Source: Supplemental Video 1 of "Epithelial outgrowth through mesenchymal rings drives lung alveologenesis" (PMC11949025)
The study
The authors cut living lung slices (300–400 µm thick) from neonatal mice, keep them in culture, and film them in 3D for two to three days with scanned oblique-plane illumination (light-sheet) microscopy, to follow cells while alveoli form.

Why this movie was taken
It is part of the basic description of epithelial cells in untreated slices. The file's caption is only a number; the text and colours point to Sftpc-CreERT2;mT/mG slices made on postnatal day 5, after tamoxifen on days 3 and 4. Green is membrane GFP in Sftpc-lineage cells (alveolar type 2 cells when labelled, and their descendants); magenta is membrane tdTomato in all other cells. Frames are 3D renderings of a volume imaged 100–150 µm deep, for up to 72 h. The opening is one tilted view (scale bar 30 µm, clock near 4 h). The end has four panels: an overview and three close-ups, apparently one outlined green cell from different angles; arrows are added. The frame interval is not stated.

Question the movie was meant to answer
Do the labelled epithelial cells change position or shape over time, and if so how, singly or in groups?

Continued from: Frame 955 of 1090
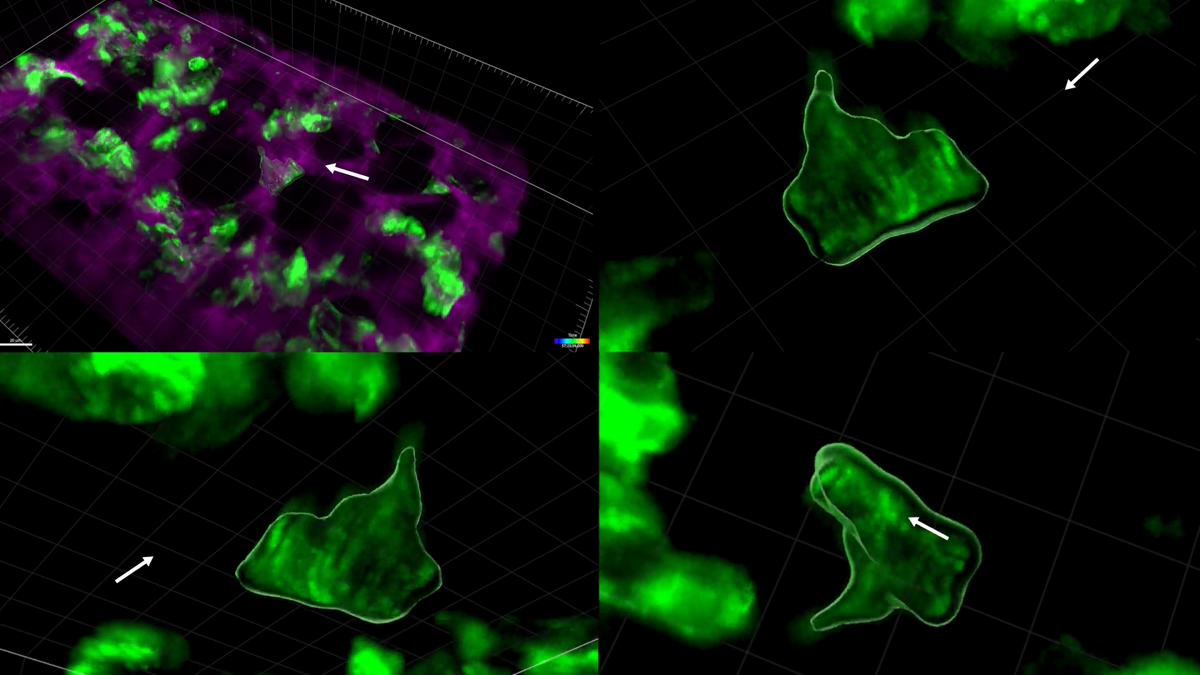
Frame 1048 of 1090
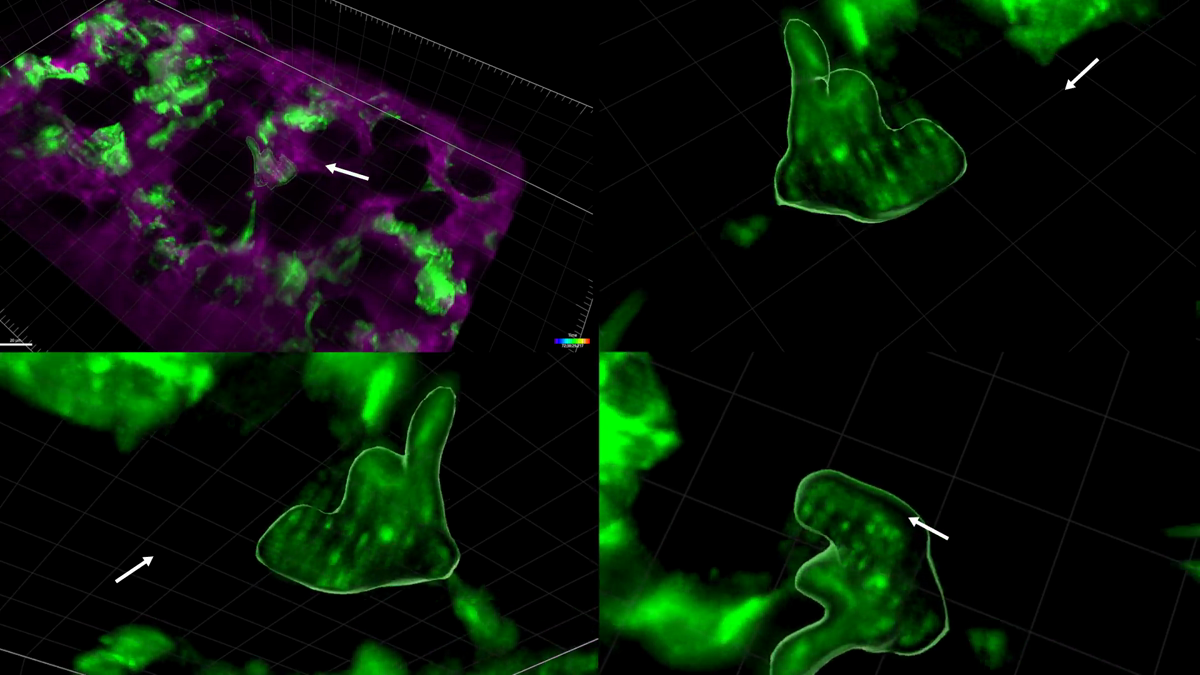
The arrowed AT2-lineage cell consolidates its spike into a broad, finger-like arm over roughly 15 h (the small clock seems to run from about 57 h to 72 h), while a rounded lobe rises beside it. The outline jumps along the arm near 66–67 h, but fainter GFP already reached well past it, so the arm grew gradually. It then holds its length, suggesting a stabilised, probably adherent extension rather than a brief exploratory spike.

Labelled neighbours now approach. From about 64 h, a GFP-positive strand lies by the corner opposite the arm; it appears to touch in one view, but another shows a gap. It probably belongs to the lower-wall process described earlier. Another neighbour lengthens toward the cell, mainly in the last few hours. Stretch by moving septa or active spreading could bring them together, so late shape changes may no longer be independent. Bright internal spots become more distinct, but could be vesicles, membrane folds or sampling artefacts.

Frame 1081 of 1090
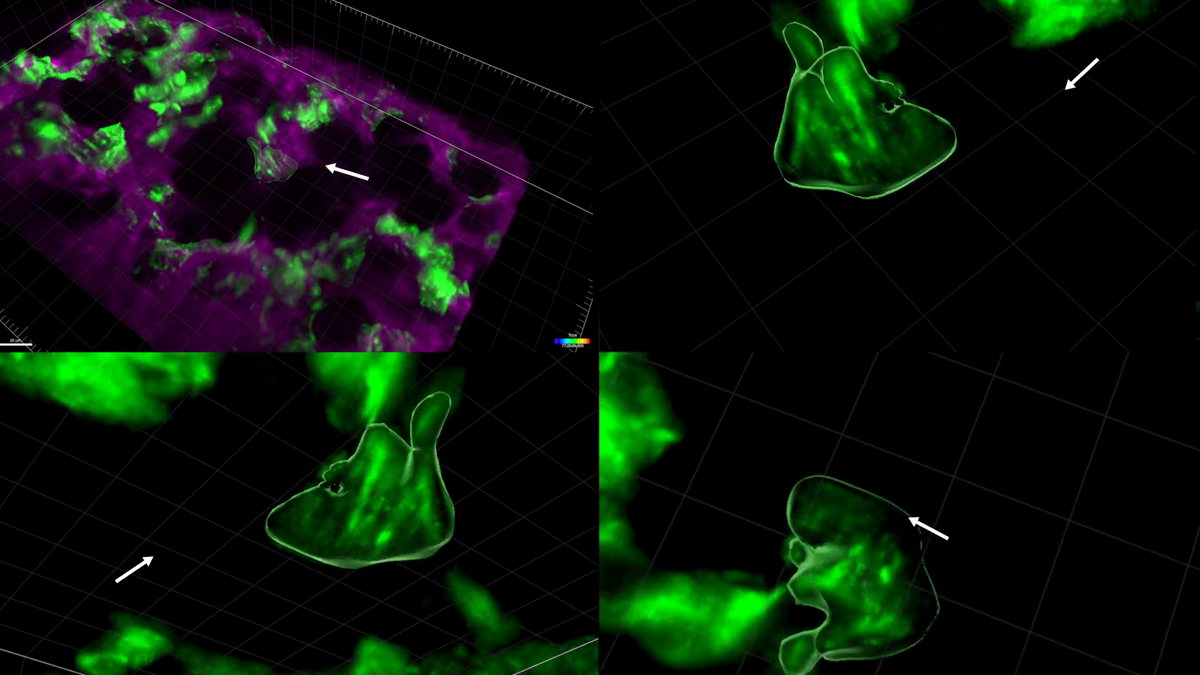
The arrowed AT2-lineage cell loses its apparent link to the lower wall and gathers toward the neighbour on the opposite side over about 5 h (clock 72 to 77 h). The segmentation twice takes in a thin strand from the corner opposite the arm, suggesting near-contact, but by mid-interval GFP no longer bridges the gap. In the overview the last of the tdTomato-positive neck between the central lumens disappears by about 75 h, and the strand shortens to the spike noted earlier.

The cell's lower margin moves a few µm away from that wall, while the rounded lobe sharpens to a peak almost touching the upper neighbour. The arm narrows and shortens slightly, so its stability was only temporary. Gradual retreat after the neck has already thinned fits slow release of tension and continued contraction better than elastic snapping, although a shift in depth could also hide the strand.

Internal spots become streaks pointing toward the lobe, perhaps membrane folds under tension. The cell ends as an angular sheet, showing strong individual reshaping within a moving septum, with type 1 fate unproven.

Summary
At postnatal day 5, septa carry AT2 cells, which make surfactant and can act as progenitors, over capillaries, fibroblasts and matrix. Near 4 h, most Sftpc-lineage cells are compact (10–15 µm), single or grouped along airspace walls.

By 23 h, one group has lengthened into an arched band and neighbouring cells have joined into a chain, while another band has bunched. Near 23 h the tissue shifts about 2 µm as a block, probably by settling or drift. From 23 to 56 h, the arched band gathers into a cluster while other cells broaden along lumens. By 77 h, angular, sheet-like profiles coexist with a compact chain, and two central airspaces appear joined.

One outlined cell on the partition between them shows the individual course: an ovoid lengthens from about 10 h, is longest near 17 h, becomes a broad plate by about 23 h, then a folded sheet by about 40 h. It sends out an arm from about 57 h and ends as an angular sheet. Protrusion, adhesion and contraction probably drive this, with moving septa adding stretch.

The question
Yes: labelled cells change shape and, locally, position, both singly and in groups. The movie answers clearly for shape and partly for movement. Frames 625–1081 show one outlined cell going from ovoid to angular sheet, supported from three angles. Frames 247–343 and 346–586 show groups lengthening, gathering and flattening. Another film of this slice outlines three such groups, in which separate cells become continuous, although each cell's share stays unresolved here. Clustering and cell extension were also reported in cultured slices from postnatal day 3–4 mice (PMC6414680).

Movement is less certain. The outlined cell comes about 20 µm closer to a compact cell across the neighbouring lumen, but the wall carrying it moves too. Neighbouring groups behave differently, favouring local rearrangement, but the block shift (343–346; 742–745) and septal remodelling also carry cells. Long-range migration is not shown. Only one cell is outlined, and type 1 fate is untested.

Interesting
1. The outlined cell's reshaping is not one steady flattening: it lengthens, shortens, widens, then sends out an arm that partly recedes (frames 625–1081). It may probe for adhesions before spreading. I am fairly sure of the sequence, less of the cause. Test: image F-actin and a type 1 reporter, with and without myosin or Rac inhibition.

2. The wall between the central airspaces fills in within about 5 h of the start (frames 263–287), then thins and disappears between about 48 and 75 h; a GFP-positive process lengthens along it, then retreats as it fails (frames 447–571; 1048–1081). A thin septum under tension may have ruptured, or the tissue may have shifted in depth at both ends of the film. Confidence in the thinning is good, in its cause low. Test: section the filmed volume, stain matrix, and cut such walls by laser to measure recoil.

3. Flat and bulky lineage cells coexist within tens of micrometres at 77 h (frame 598). Local wall mechanics or cell state may set shape. The contrast is clear; its cause is a guess. Test: stain the filmed slice for AT2 and type 1 markers, and map wall strain.

